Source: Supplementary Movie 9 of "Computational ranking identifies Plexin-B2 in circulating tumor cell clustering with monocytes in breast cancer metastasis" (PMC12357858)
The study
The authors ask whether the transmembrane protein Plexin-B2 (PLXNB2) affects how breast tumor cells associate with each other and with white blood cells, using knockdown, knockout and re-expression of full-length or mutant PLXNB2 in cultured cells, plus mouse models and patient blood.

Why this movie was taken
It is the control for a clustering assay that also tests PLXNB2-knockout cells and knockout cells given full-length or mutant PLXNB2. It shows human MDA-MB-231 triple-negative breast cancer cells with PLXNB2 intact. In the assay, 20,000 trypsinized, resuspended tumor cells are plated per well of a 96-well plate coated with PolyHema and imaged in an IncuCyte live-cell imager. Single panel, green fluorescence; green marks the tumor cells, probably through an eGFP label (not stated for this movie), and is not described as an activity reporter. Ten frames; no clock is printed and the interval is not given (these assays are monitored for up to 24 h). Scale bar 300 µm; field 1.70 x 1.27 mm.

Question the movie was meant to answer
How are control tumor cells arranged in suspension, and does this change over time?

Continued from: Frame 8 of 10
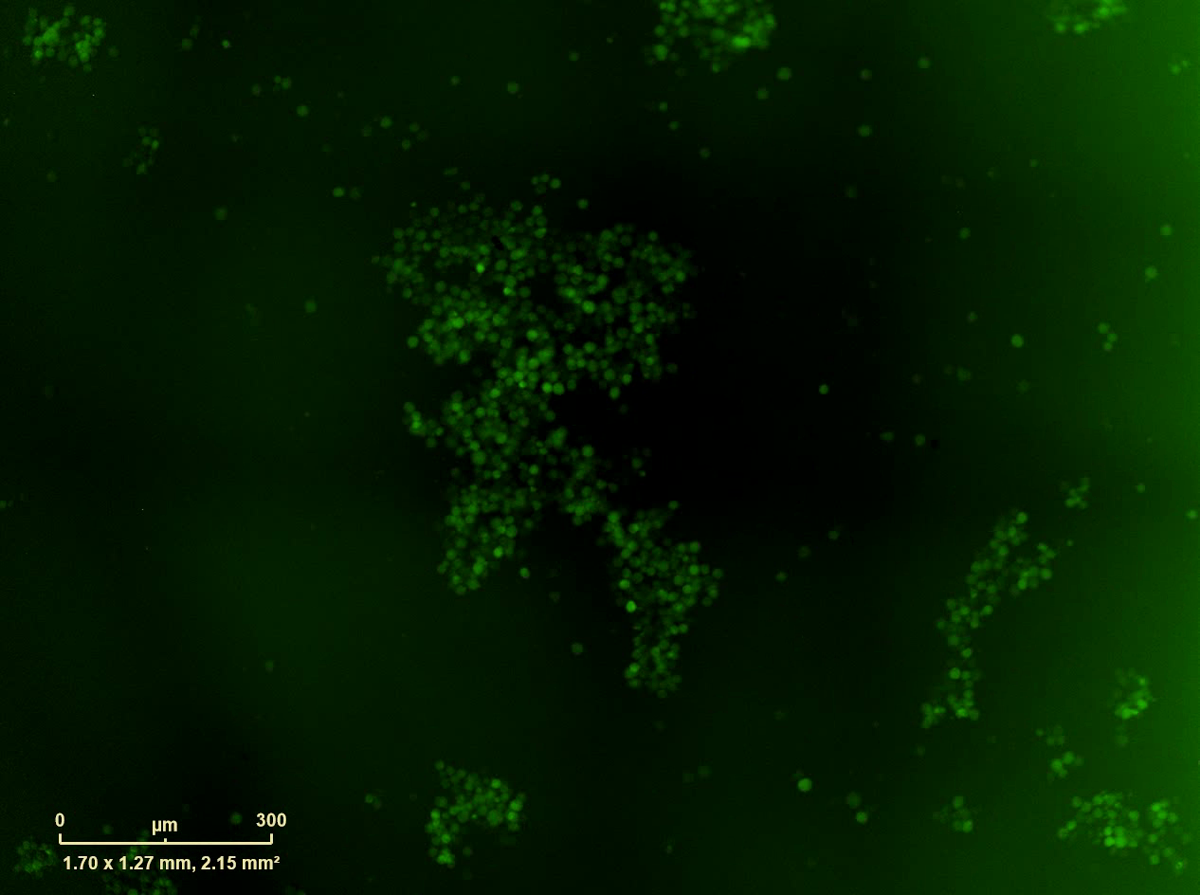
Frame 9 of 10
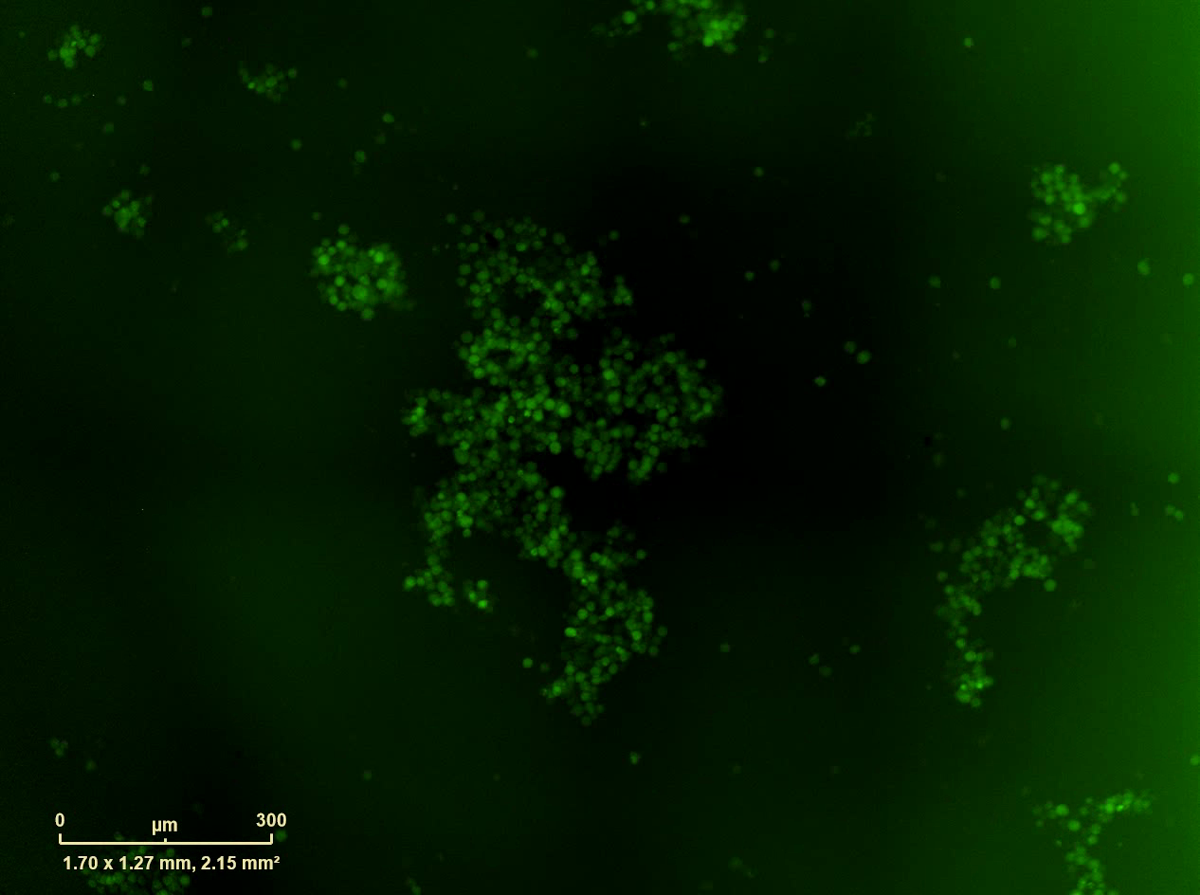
The cells in the main raft now behave as a connected but pliable sheet. Its arms, narrow neck and lower lobe remain recognisable while the body turns clockwise unevenly, by roughly 25 degrees at the side lobe and about half that at the lower lobe, so it bends as well as rotates. Dark specks nearby stayed put, so this is cell movement. Neighbours keeping their arrangement through turning and bending is better support for real adhesion, perhaps partly through Plexin-B2, than crowding alone, although a smooth shared flow could preserve some of this pattern.

The contacts still yield: the lower-left arm has thinned into a strand with a small clump apparently separated at its tip, and gaps have opened through the upper raft. Elsewhere cells crowd closer, so resolvable cell number, covered area and typical neighbour spacing are almost unchanged; the raft has been reshaped, with no clear net loosening or compaction.

Beside it sits a rounder group, about 130 µm across, whose overlapping cells suggest local piling and perhaps early compaction. It probably drifted in already assembled, since no such group was there before. The elongated chain has broadened at its upper end, probably by capturing the small group beside it.

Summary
These MDA-MB-231 cells had no adhesive surface to spread on, so lasting contacts had to form mainly between cells. Movement over the coating, probably by fluid flow and settling, brought them together, and weak adhesion probably then retained some contacts. No clock is printed, so timing is by frame; frame 10 repeats frame 9. In frame 1 most cells were singles, pairs or short chains. In frames 2–3 they gathered into curved files that divided into clumps of about 5–20 cells. By frame 5 neighbouring clumps had joined into patches of fifty or more, although one tight-looking strip had probably loosened. Rafts of roughly 200 cells in frame 6 and several hundred in frame 7 followed, with some cells overlapping. In frames 8–9 the main raft stopped growing clearly but was reshaped, turning and bending while largely holding together, and about a quarter of the cells left view. Cells stayed round and rafts stayed porous, so no smooth, compact spheroid formed. Field shifts of about 235, 165 and 310 µm at frames 2, 4 and 6 exaggerate some of the apparent movement and growth; in the other intervals the field was nearly still and the motion belongs to the cells.

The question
The movie answers this clearly for overall arrangement and partly for mechanism. Control cells began mostly dispersed (frame 1), formed loose local groups (frames 3–5), and ended largely in multicellular rafts, chains and patches, with some singles remaining (frames 7–9). The share of detected cells in groups of five or more rose from almost none to about three quarters. The final arrangement is therefore clustered but mostly uncompacted. Frames 8–9, where the raft deforms without scattering, best support real adhesion, although shared flow is not excluded. Growth rate cannot be measured, because the interval is unknown and cells and field both move. This control alone cannot show that Plexin-B2 causes clustering. In the paper's knockout movie, cells also reach porous rafts of a hundred or more by frames 6–7, before much of that material leaves view, so forming such rafts does not by itself require Plexin-B2; a causal claim needs whole-well, replicated comparison with the knockout and rescue.

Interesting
First, the main raft bends, opens gaps and apparently sheds a small clump without compacting (frames 8–9). In other work this line has minimal E-cadherin and makes loosely adhered spheroids (PMC13116449), so contacts may hold but transmit little contractile tension. The movie may also simply stop too early: in the paper's longer rescue movie, similar rafts later become dense, bright masses. My confidence in weak tension is therefore low to moderate; longer imaging, gentle shear or pipetting, plus actomyosin staining, would test it.

Second, large assemblies seem to grow mainly by merging of existing groups (frames 3–7), so flow and encounter rate may set cluster size as much as adhesion does. I am moderately confident. Faster imaging with a fixed field, mixing two differently labelled populations, or varying density and agitation would separate these effects.

Third, bodies nearly 40 µm wide appear early, and one ends up within a crowd of cells (frames 3–5). They could be polyploid giant cancer cells acting as cluster cores, but loose files already lay there before that body arrived, so it more likely joined the crowd than seeded it, and debris is equally possible. Confidence is low. DNA and viability staining with tracking would tell.

